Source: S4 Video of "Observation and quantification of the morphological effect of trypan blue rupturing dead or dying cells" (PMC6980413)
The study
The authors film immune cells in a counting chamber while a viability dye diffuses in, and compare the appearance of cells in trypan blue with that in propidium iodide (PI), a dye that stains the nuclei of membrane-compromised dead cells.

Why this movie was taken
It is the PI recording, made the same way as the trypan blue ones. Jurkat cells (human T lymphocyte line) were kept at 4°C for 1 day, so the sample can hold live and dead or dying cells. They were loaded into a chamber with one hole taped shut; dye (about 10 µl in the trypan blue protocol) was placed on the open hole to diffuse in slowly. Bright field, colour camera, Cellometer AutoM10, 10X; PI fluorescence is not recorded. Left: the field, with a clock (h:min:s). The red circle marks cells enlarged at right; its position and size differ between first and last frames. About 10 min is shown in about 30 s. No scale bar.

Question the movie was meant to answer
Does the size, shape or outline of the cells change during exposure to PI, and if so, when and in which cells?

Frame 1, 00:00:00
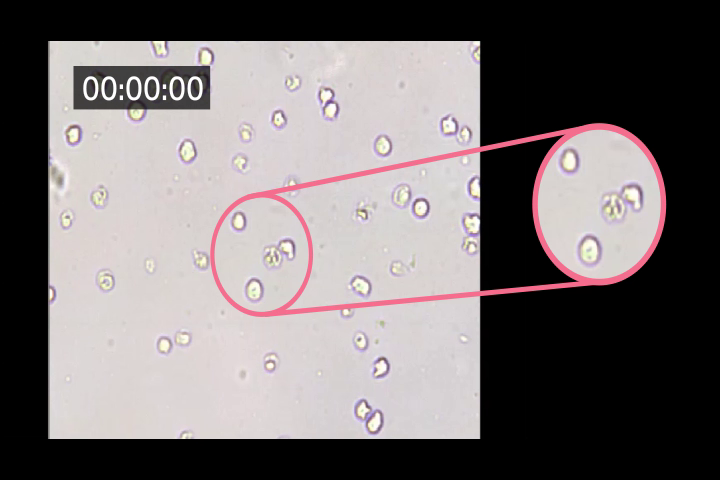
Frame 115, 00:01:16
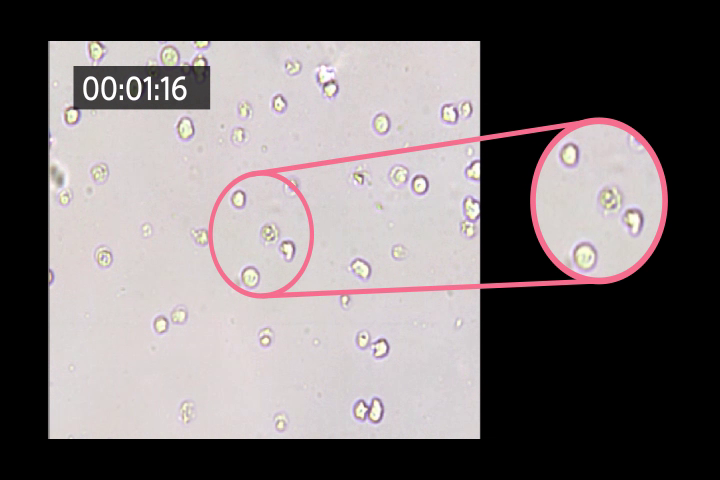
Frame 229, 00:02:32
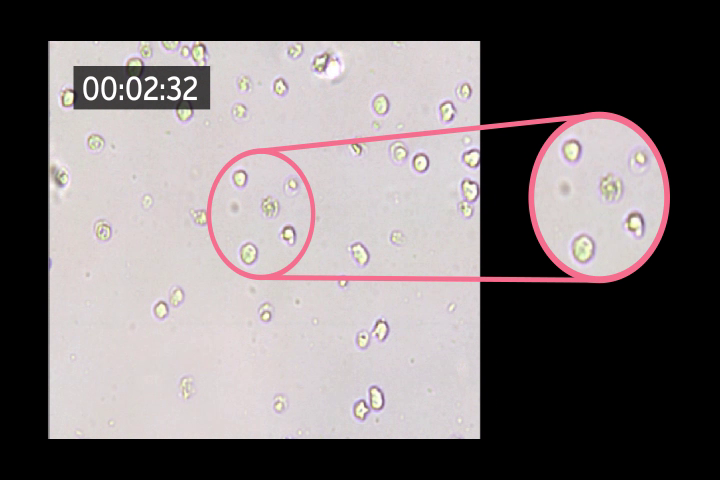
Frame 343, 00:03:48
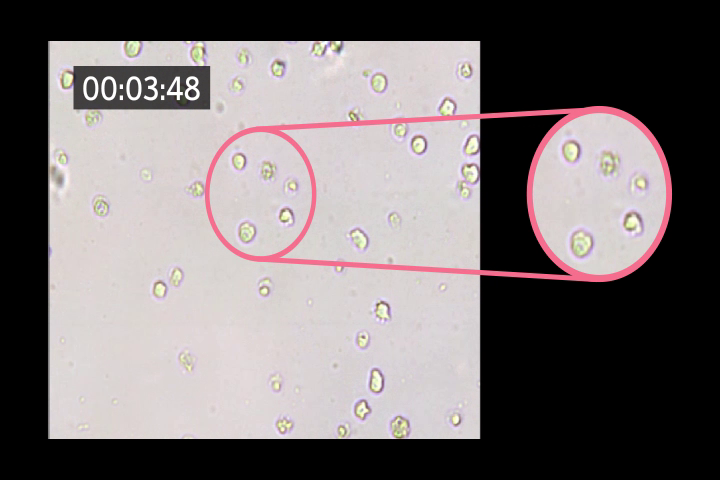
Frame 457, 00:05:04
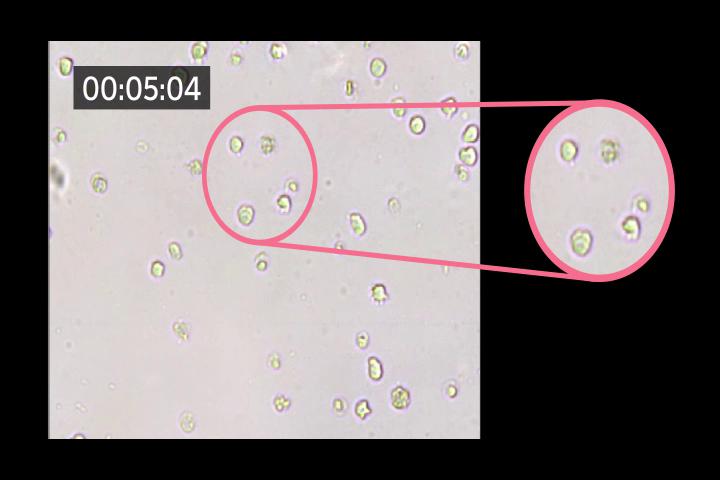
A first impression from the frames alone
A steady one-way flow persists for ten minutes in a chamber meant to be dead-ended, so PI delivery may not be diffusive. Seen: the granular enlarged cell covers nearly the same distance in each interval until it leaves, and all clearly trackable moving cells and particles, including blurred ones at other depths, travel the same general way. No counterflow is evident. Known: a chamber with one hole sealed should carry little net flow, and a small dye diffuses only about a millimetre or less in ten minutes. Inference: a leaking seal, evaporation at the open hole or pressure from the dye drop could drive the flow. If the flow runs toward the open hole, it would carry PI away from these cells. The absence of a morphological response would then partly reflect absence of dye.

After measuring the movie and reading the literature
Steady flow is real; its effect on dye unproven
In a chamber with one hole taped shut, a slow one-way current moves cells and specks for about ten minutes; in the two sister films where the trypan blue front can be measured it runs in with the dye, but in the propidium iodide film itself nothing shows whether it brings dye or removes it.

The test that would settle the worry cannot be run: propidium iodide (PI) leaves no colour in this bright field and the hole is not marked, so the film cannot show whether the current brings dye or takes it away.

The current itself is real. Of 109 moving tracks, 109 go up, and 19 of 20 artificial downward particles were recovered. Template matching gave 152 up and 2 down. It is not the stage, because some objects stay put while others differ tenfold in speed: cells creep at about 9-24 px/min and the fastest specks reach 154. This fits liquid pushed through a shallow slot, slow at the floor where cells settle; depth was not measured. It is only roughly steady: the slow-cell median drops by a third, single cells little.

All five sister films also drift in one main direction, but their dye evidence is mixed. In S1 and S5 the front is clear and travels with the cells, from bottom to top. In S2 cells go down and the paper says dye did too, though my colour measure could not confirm it. In S3, the nearest match, dye rises evenly in all rows, with no lag along the flow, while dead cells turn blue. In S6 dye gain slightly leads at the side toward which cells drift, against my reading. In S1 the front also outruns the fastest tracers. So inflow is the better guess for S4, at about 0.7, no more.

That leaves half the interpretation. A flow exists where the authors describe slow diffusion and tape meant to inhibit flow, so delivery is not purely diffusive. That PI was swept away is unsupported, and contrary to the two films with a measurable front, but not excluded. The driver is untested: drop pressure with a leaky or yielding seal, or evaporation at the taped end. Drop-driven flow in filled channels is known.

The paper's PI conclusion is little affected, because premixed PI samples show compact cells, with fluorescence recorded in two figures. What remains is a methods note: timings in these films, which the authors ascribe to dye diffusion, depend on an unmeasured flow that varies between slides. A slide with the hole marked, a tracer and recorded PI fluorescence would settle it.

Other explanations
1) Outflow toward the open hole (evaporation or leak): 0.2. For: S6's dye gain leads at the side the cells move toward; S4 is blind to dye. Against: S1 and S5 (2 of 2 movies with a clear front) show the opposite, and in S3 dye kept rising and dead cells turned blue under similar drift.
2) Inflow drawn by evaporation or wicking at the taped end: 0.2 as driver; same direction as the best reading and not separable here.
3) Flow across the hole axis, neither delivering nor removing dye: 0.1. For: S3 dye shows no lag along the drift and a slight lead on the right.
4) Stage or display drift: below 0.01; still objects and 10-fold speed differences.
5) Recirculation: 0.03. No counter-moving track among 109, but a return stream outside the focal depth is not strictly excluded; the 2 down matches of a check are not followed up.
6) Active migration: below 0.01; small specks move the same way, faster.
7) PI late or too dilute whatever the flow: 0.2; dose not measured.

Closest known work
Nearest opened: PMC6980413 (source). Same setup and movies; it credits diffusion and does not report the flow. Left as new: the measured drift in its films, a methods note.
PMC9062321 (selected passages opened): a drop on a port drives spontaneous flow in prefilled channels until meniscus pressures equalise, and flow can reverse in some channels. Same: drop-driven flow in a filled chamber. Differs: network of open ports, no taped end, no viability dye. It cites Walker & Beebe 2002 and Berthier & Beebe 2007, not opened.
PMC7910579 (not opened; abstract start only): evaporation-driven transport of small molecules in nanoslits; engineered device.
PMC9682619 (not opened; abstract start only): evaporation flows inside sessile drops; background.

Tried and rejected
My first version counted S3 and early S6 as showing flow away from a bluer side; normalising each strip to its own start removed that, and S6 came out reversed. PI colour in background: no change, but no proof that PI would be visible. Core colour of 10 cells: all shift greener (R-G falls in all 10; B-G falls in most but rises in x238), looking like focus or camera drift since undyed cells in S3 and S6 also turn greener; no red gain, sensitivity unvalidated. Fixed camera marks to establish S4 orientation: failed. First S1/S5 tracking run gave no output after S6; replaced by checks. S2 short-lag matching was limited to single pixels; longer lags fixed it. Searches gave no direct precedent for a taped chamber with dye.

